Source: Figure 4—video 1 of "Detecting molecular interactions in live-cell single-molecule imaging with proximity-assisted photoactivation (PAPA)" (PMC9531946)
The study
The authors track single dye-labelled proteins in live human U2OS cells, and test whether exciting one dye (the "sender", JF549) can switch a nearby dark dye (the "receiver", JFX650) back on.

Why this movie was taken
It tests a known mixture of two proteins. A synthetic 60-subunit particle carries Halo (JF549) plus SNAPf (JFX650); free cytoplasmic SNAPf carries JFX650 only. The drawing at left shows both. After 10 s of red light to bleach or darken most JFX650, cells were imaged with 639 nm light and given alternating brief 405 nm pulses (direct reactivation, DR) and 561 nm pulses (PAPA). Twelve numbered cells are shown; for each, the left violet panel is a segment around a 405 nm pulse and the right green panel a segment around a 561 nm pulse. Both colours are false: every spot is JFX650 fluorescence. The printed label counts stimulation cycles (1 to 10). Camera frames 7.48 ms; shown at 0.11× speed; segments are not continuous in time. Scale bar 10 µm.

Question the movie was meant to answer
What appears after each kind of pulse, and how do the spots move in the violet and green panels?

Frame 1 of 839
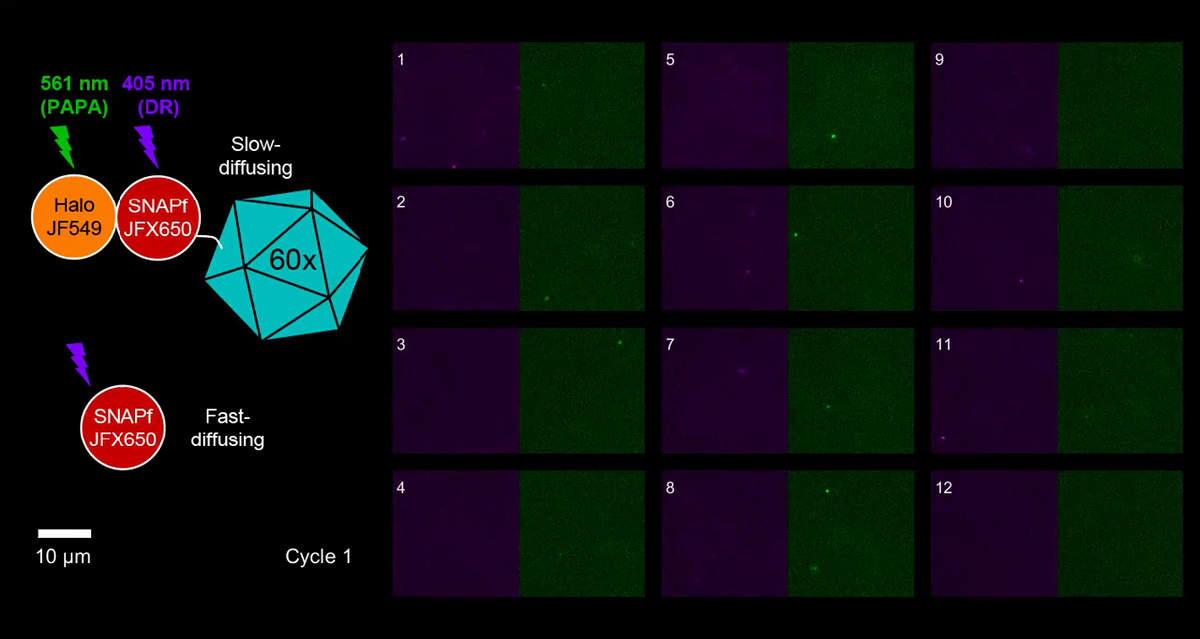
These living U2OS cells carry two populations of JFX650-labelled SNAPf in their cytoplasm. One is free SNAPf, a small protein expected to cross a fair fraction of a micrometre within one 7.48 ms frame. The other is fused to Halo-JF549 and built into a 60-subunit particle, whose bulk should make it diffuse far more slowly through crowded cytoplasm. Intense red light drives JFX650 into a dark state that is partly reversible. A 405 nm pulse can revive the dye directly, whichever protein carries it, whereas 561 nm light excites JF549, which should revive only JFX650 lying within nanometres. The experiment therefore asks whether PAPA picks out the particles from the mixture, with mobility identifying each population.

At the start of cycle 1, nearly all JFX650 is dark or bleached: each segment holds no more than a few spots, and cells 4 and 12 are almost empty. The few emitters, such as those in the 405 nm segments of cells 6 and 10 and the 561 nm segments of cells 5 and 8, are probably molecules that escaped shelving or recovered spontaneously, though one frame cannot show whether a pulse has already fired. The diffuse spot in cell 10's 561 nm segment may be out of focus or moving during exposure. A still image cannot tell particles from free SNAPf.

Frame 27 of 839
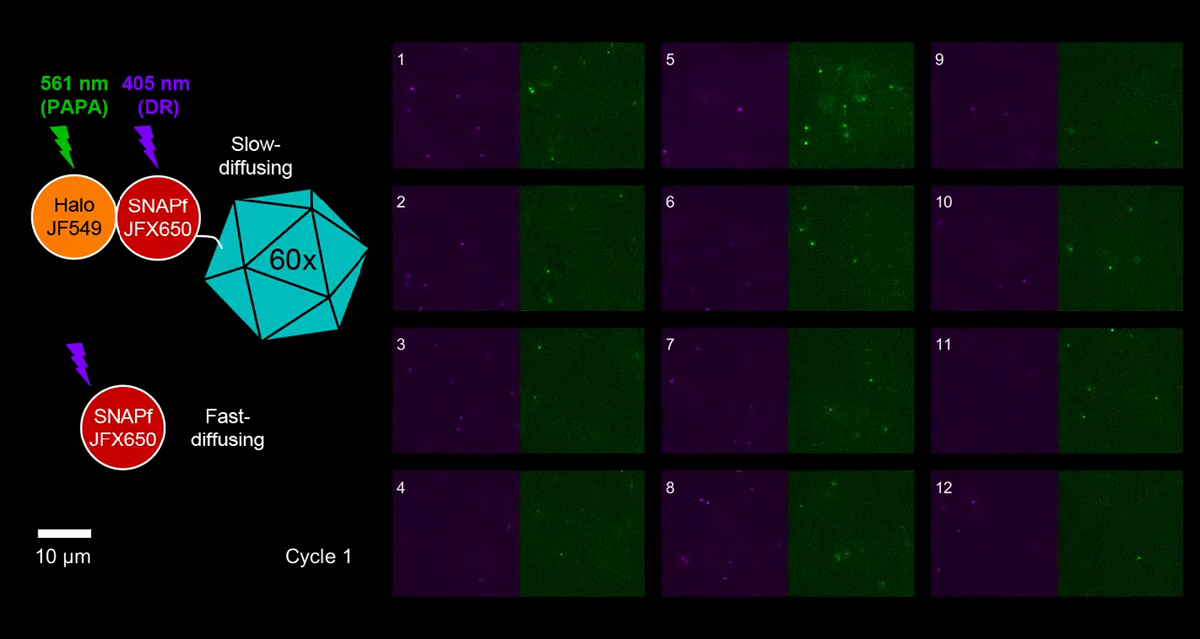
Both pulses have now fired and revived JFX650. Every cell stayed sparse through frame 23, so frame 1 was a pre-pulse baseline. At the 561 nm pulse, fluorescence almost certainly from the excited sender, JF549, floods the cytoplasm for one camera frame and saturates the display. It leaves dark ovals in most cells, though not cell 5, as expected if nuclei exclude Halo-JF549 because assembled particles are too large for nuclear pores. One camera frame later (7.5 ms; each is displayed twice), new emitters stand in nearly every segment, too abruptly and synchronously for spontaneous recovery.

After 405 nm, scattered spots appear, as in cells 1, 3 and 8, some already during the pulse, consistent with direct reactivation of either population. After 561 nm, cell 5 gains the most, about ten spots over a hazy background that is probably out-of-focus emitters. JF549 acting on neighbouring JFX650 would explain this, though spot number alone does not prove proximity.

Before the pulse, one emitter in cell 6's 561 nm segment barely moved, as a bulky particle would. The 405 nm segments of cells 7 and 10 also held a spot near one site, and cell 10's persists now, so leftover emitters in either segment can be slow. The newly revived molecules' mobility cannot yet be judged.

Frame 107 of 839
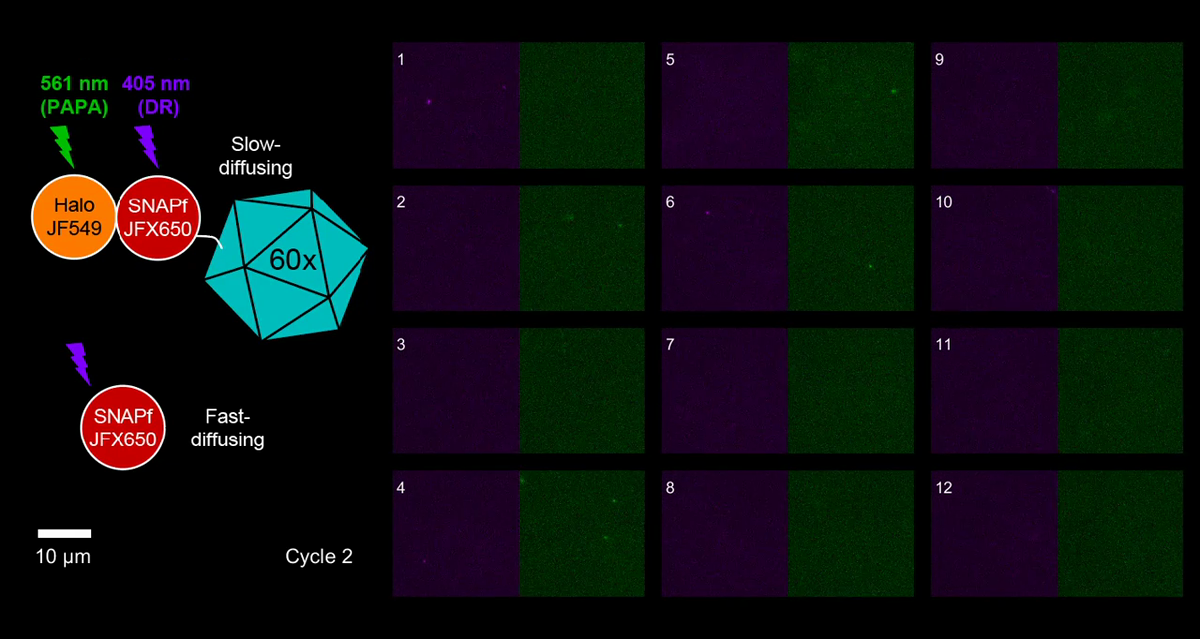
The two pulses now appear to reveal different mixtures. After 561 nm, several emitters that lit up with the pulse stay near their sites: one each in cells 2 and 8 ends the segment, about 0.2 s later, roughly 0.3 µm from where it began, and one in cell 3 shifts under 1 µm over about 0.15 s. This fits JFX650 anchored to the bulky particle beside JF549. Cell 6 keeps a cluster near one site too, but at least two of its emitters predate the pulse.

After 405 nm, spots in cell 6 mostly occupy new positions each time, as expected for rapidly diffusing free SNAPf, but switching or leaving focus could look the same. Cell 5's 405 nm segment mixes such spots with one emitter that appears during the pulse and keeps its site to the end, as does one from just after the pulse in cell 4, so direct reactivation probably reaches particles also. Cell 10's stationary 405 nm spot is a leftover and adds nothing.

Cell 5's 561 nm spots thin from about ten to a few, probably through bleaching or return to the dark state under 639 nm light, or drift out of focus. Cycle 2 then opens sparse; its abrupt drop spans an unshown interval, so the revived state has been largely reset before the next pulse.

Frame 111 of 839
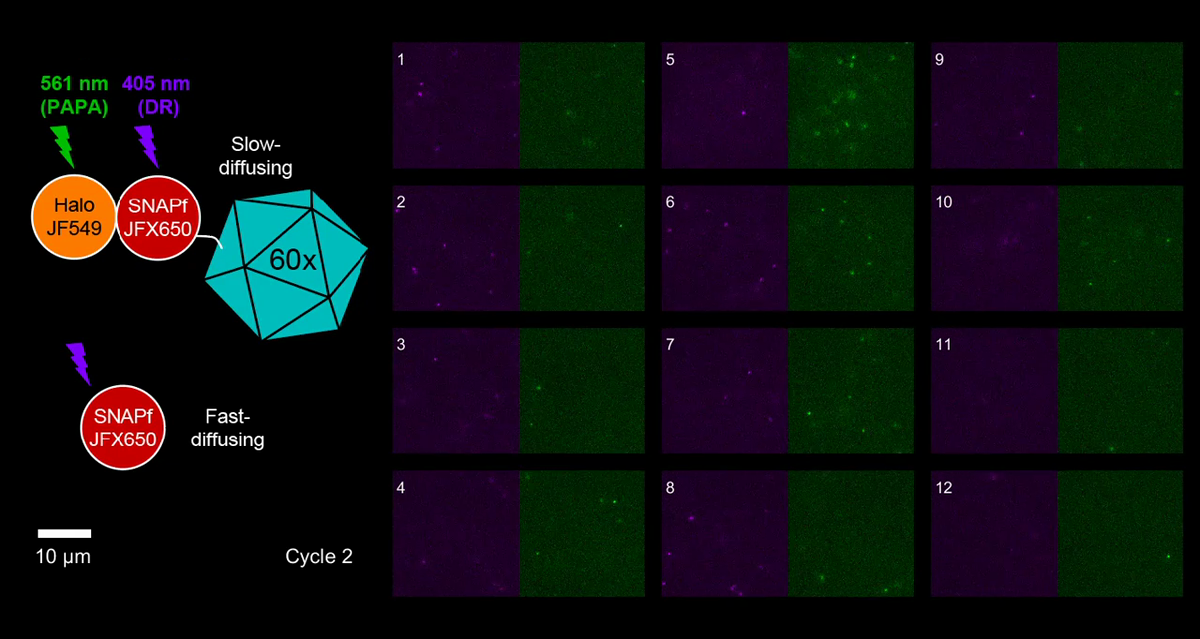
The second pair of pulses fires and JFX650 is revived again within one camera frame, so bleaching in cycle 1 left a dark pool that can still be switched back on. The sender glow returns at the 561 nm pulse, again for one camera frame, and fills the same cytoplasm around the same dark ovals; the clearest, in cell 3, is a complete oval within the cytoplasm, as a nucleus excluding Halo-JF549 would be. The pattern is reproducible, which fits sender carried by particles that stay in the cytoplasm.

Once the glow ends, discrete emitters remain. Cell 5, whose whole segment glowed, again gains the most, with clear gains in cells 4, 6, 7 and 10 and few in cells 11 and 12. After 405 nm, scattered emitters appear in cells 1, 2, 6 and 8, some already during the pulse frame. In cells 2 and 4, 561 nm-segment spots present before the pulse remain in place, so not every slow spot afterward is newly revived.

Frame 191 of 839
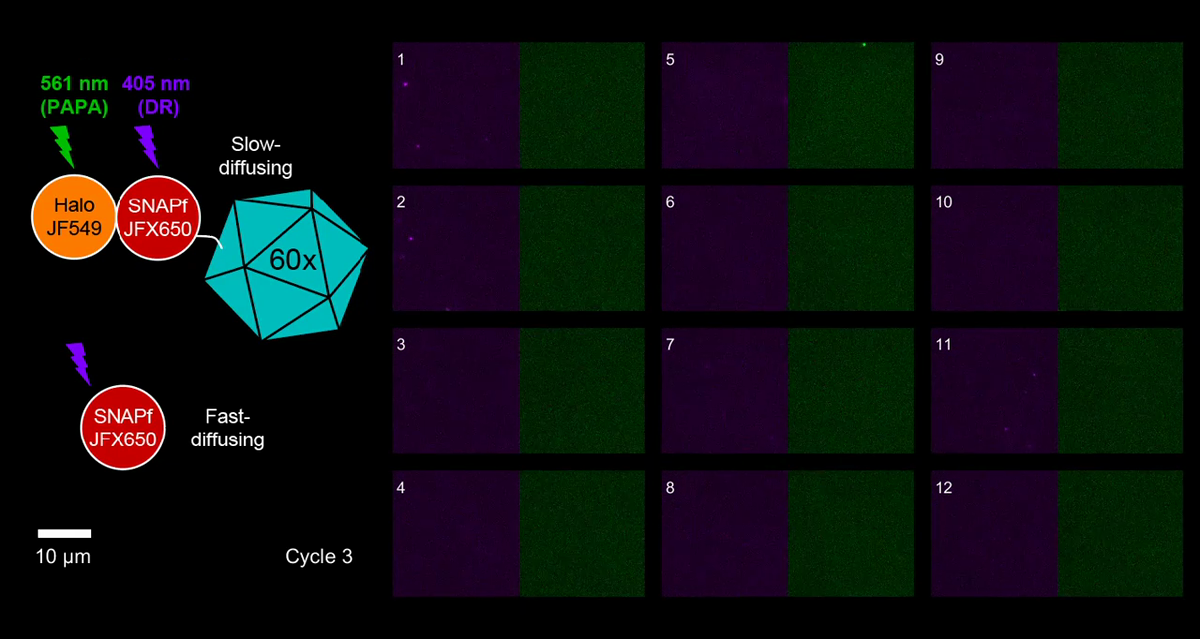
Pulse-revived JFX650 now shows its mobility as cycle 2 fades. After 561 nm, cell 7 keeps emitters near the same sites for about 0.15 s or longer, one creeping only about 1 µm, and cell 10 retains a small group. Such confinement fits JFX650 held beside JF549 on the bulky particle. After 405 nm, spots in cells 3 and 5 more often change position, consistent with free SNAPf, though blinking or focus changes could look similar. Cell 2 is different: among its 405 nm emitters, one appears during the pulse and keeps within about 1 µm to the end of the segment, some 0.2 s later, and a second creeps about 2 µm. In cell 10, two emitters that appear after the pulse barely move for about 0.1 s. Direct reactivation therefore seems to reach particles too.

Cell 5's 561 nm emitters thin from about ten to a few, again probably through bleaching, return to the dark state or loss of focus. Cycle 3 then opens before its pulse with most segments dark. The near-stationary leftovers in the 405 nm segments of cells 1 and 2 therefore cannot be credited to this cycle's light pulses.

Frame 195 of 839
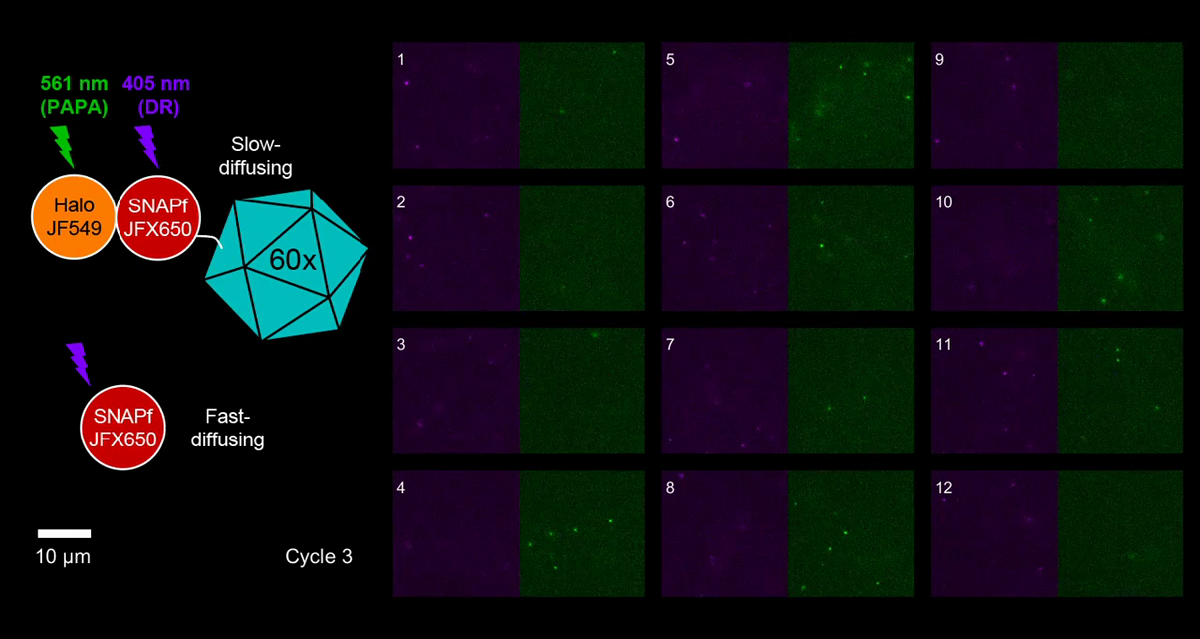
The cells answer a third pair of pulses, so two rounds of bleaching have not exhausted the switchable dark JFX650. Under 561 nm light, fluorescence from the excited sender, probably JF549, again fills the cytoplasm for one camera frame, with the same dark ovals where nuclei appear to exclude Halo-bearing particles. As the glow clears, cells 4, 5, 8 and 10 show at least five or so emitters each and cell 11 about three. All began dark, so these are probably newly revived; in cells 7 and 11 they lie outside the nuclear shadows or near their edges. Cells 9 and 12 also glow but reveal almost none, so sender alone is not enough: receivable dark JFX650 may be scarce there, or switching by chance rare.

After 405 nm, cells 6, 7 and 8 gain scattered emitters, several dim or blurred, as fast diffusion or defocus would produce. Cell 1's pair and one emitter in cell 2 predate the pulse and have hardly moved. Mobility of the new emitters cannot yet be judged.

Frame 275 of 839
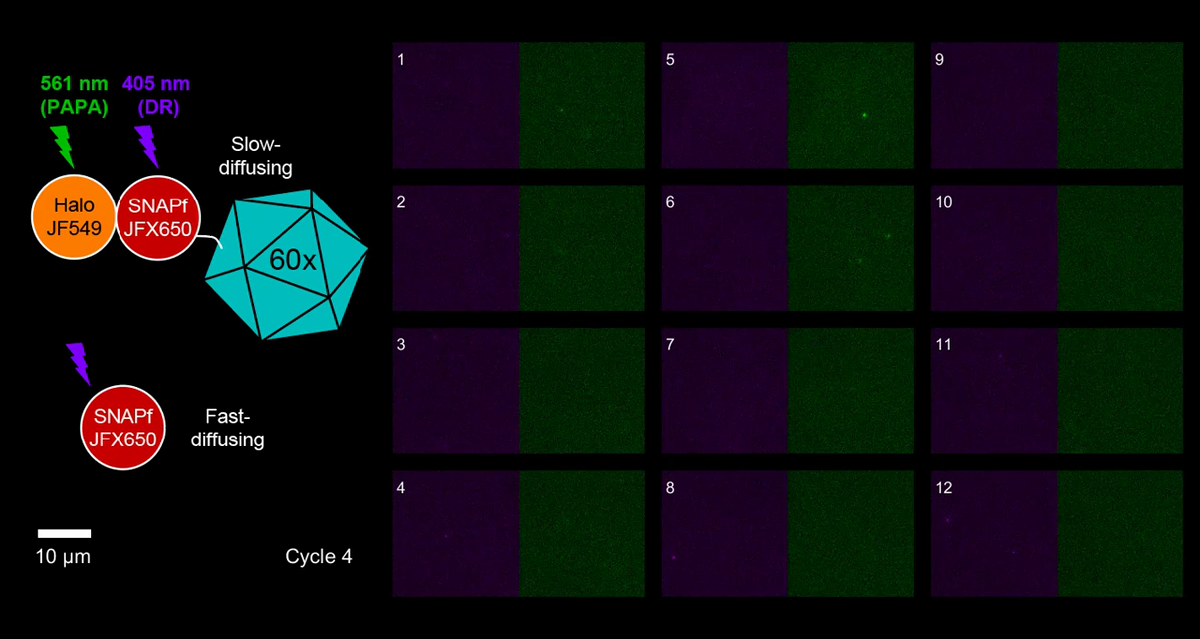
JFX650's mobility becomes readable as cycle 3 decays, and the 561 nm segments again favour slow emitters. Cell 11 is the clearest case: two neighbouring spots, absent before the pulse, stay within about 0.6 µm of their first sites for nearly 0.2 s, as expected for dye revived on bulky particles. Cell 4's group of about five thins, but three of its emitters keep their sites for about 0.2 s while flickering in brightness, so blinking or small focus changes probably contribute alongside bleaching. Cell 5 also keeps emitters clustered in one region.

After 405 nm, spots in cells 3 and 8 mostly change position, consistent with free SNAPf. One emitter in cell 6 holds still for about 0.1 s, and one in cell 12, lit during the pulse, for about 0.2 s, again fitting direct reactivation on a particle.

Cycle 4 then opens with nearly all cells dark. Its few leftovers include nearly stationary spots in cell 6's 561 nm segment and cell 12's 405 nm segment, so slowness alone does not identify a PAPA-revived molecule.

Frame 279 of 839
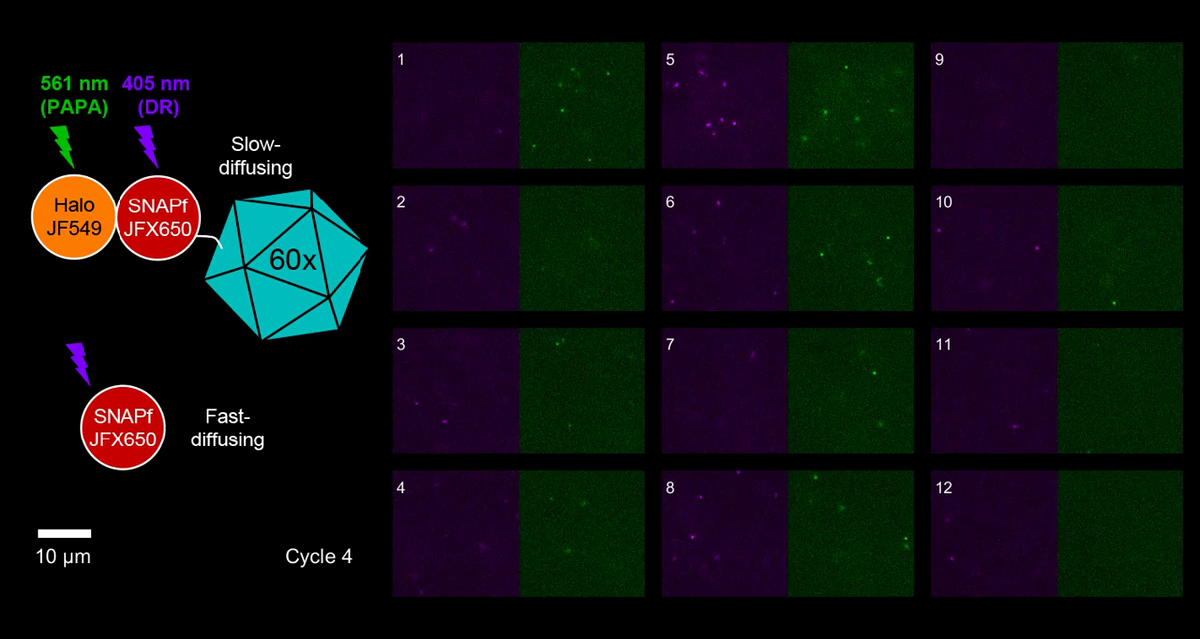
JFX650 is revived a fourth time, and in cell 5 the 405 nm pulse now yields several emitters, at least as many as its 561 nm segment. This shows that spot number cannot separate the two mechanisms. Direct reactivation draws on dark dye from both proteins, so local abundance of dark JFX650 probably sets much of the yield.

After the brief sender glow, cell 1 gains about five emitters and cell 8 several from a dark start. In cells 1 and 6, spots that predate the pulse remain in place beside new ones. Cells 9 and 12 again light up with sender but reveal almost no receivers, strengthening the view that sender alone is insufficient.

Cell 10's 405 nm segment was dark beforehand. One emitter appears during the pulse and has hardly moved one camera frame later (7.5 ms). That suits dye revived directly on a particle, although so short a step is only a weak test. Most other new emitters cannot yet be followed.

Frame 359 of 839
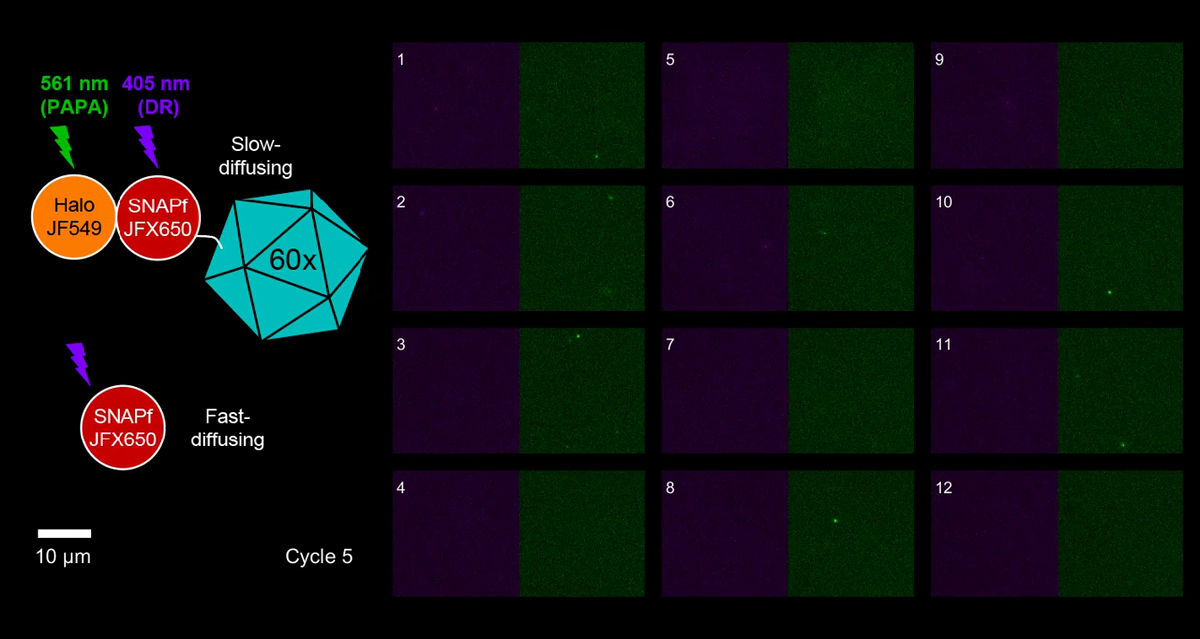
JFX650 on particles continues to stand out by its confinement as cycle 4 fades. In the 561 nm segments, emitters in cells 8 and 10 and a neighbouring pair in cell 4 stay near the same sites for about 0.2 s, as expected when dye rides on the bulky particle. All three segments were dark just before the pulse, so these emitters are probably PAPA-revived.

After 405 nm, spots in cells 2, 4 and 7 mostly change position, consistent with free SNAPf, while one in cell 3 and the pulse-lit one in cell 10 keep their sites for about 0.2 s, cell 10's with gaps. Direct reactivation thus continues to sample what look like both populations.

Cell 5's 561 nm emitters nearly vanish, then a couple reappear, again suggesting blinking or refocusing alongside bleaching. Cycle 5 opens almost dark; before any visible sender glow, single spots appear in the 561 nm segments of cells 3, 8, 10 and 11, among others, probably through spontaneous recovery or movement into focus.

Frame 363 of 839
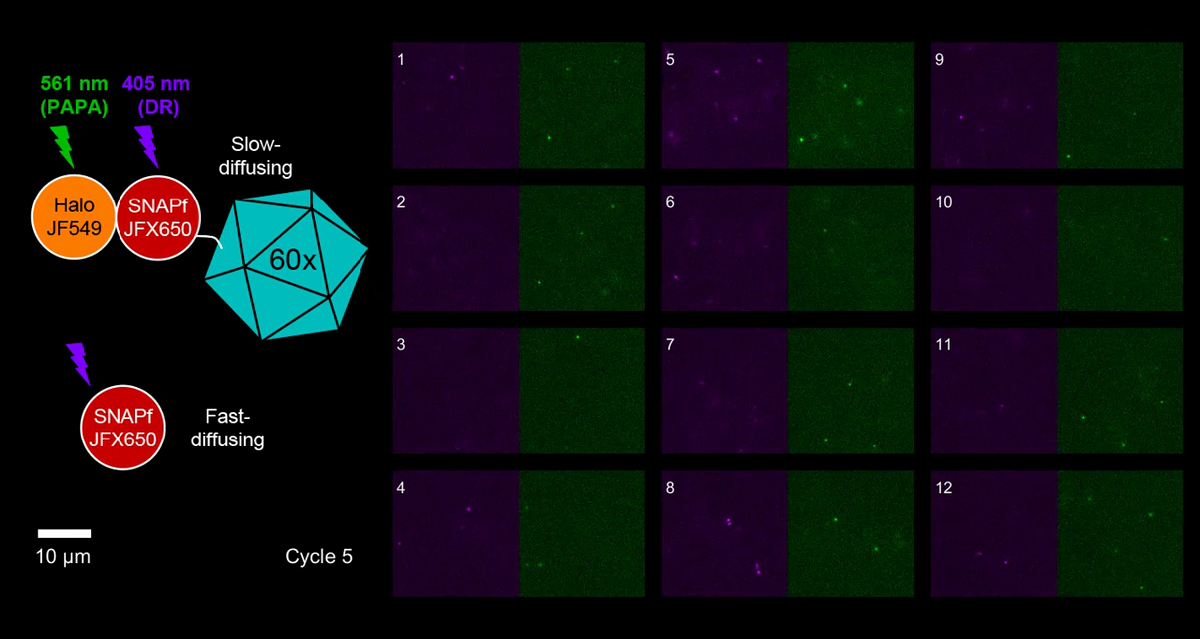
JFX650 is revived a fifth time, so four earlier rounds of bleaching have still not exhausted the dark pool. After the one-frame sender glow, cell 5 gains several emitters in its 561 nm segment and cell 7 gains three from a dark start. Cell 12 shows about four, so its poor yield in earlier cycles probably reflected rare switching rather than a lack of receivers. Cell 3 also fills with sender yet keeps only its earlier spot, so excited sender raises the chance of revival without guaranteeing a visible receiver.

Emitters in cells 3, 8, 10 and 11 that predate the pulse have stayed in place, as expected on bulky particles, but PAPA cannot be credited for them.

After 405 nm, cells 5 and 8 gain several emitters. A close pair in cell 8 appears during the pulse and hardly moves in the next camera frame (7.5 ms), fitting direct reactivation on a particle, perhaps the same one, though the interval is short; most others cannot yet be followed.

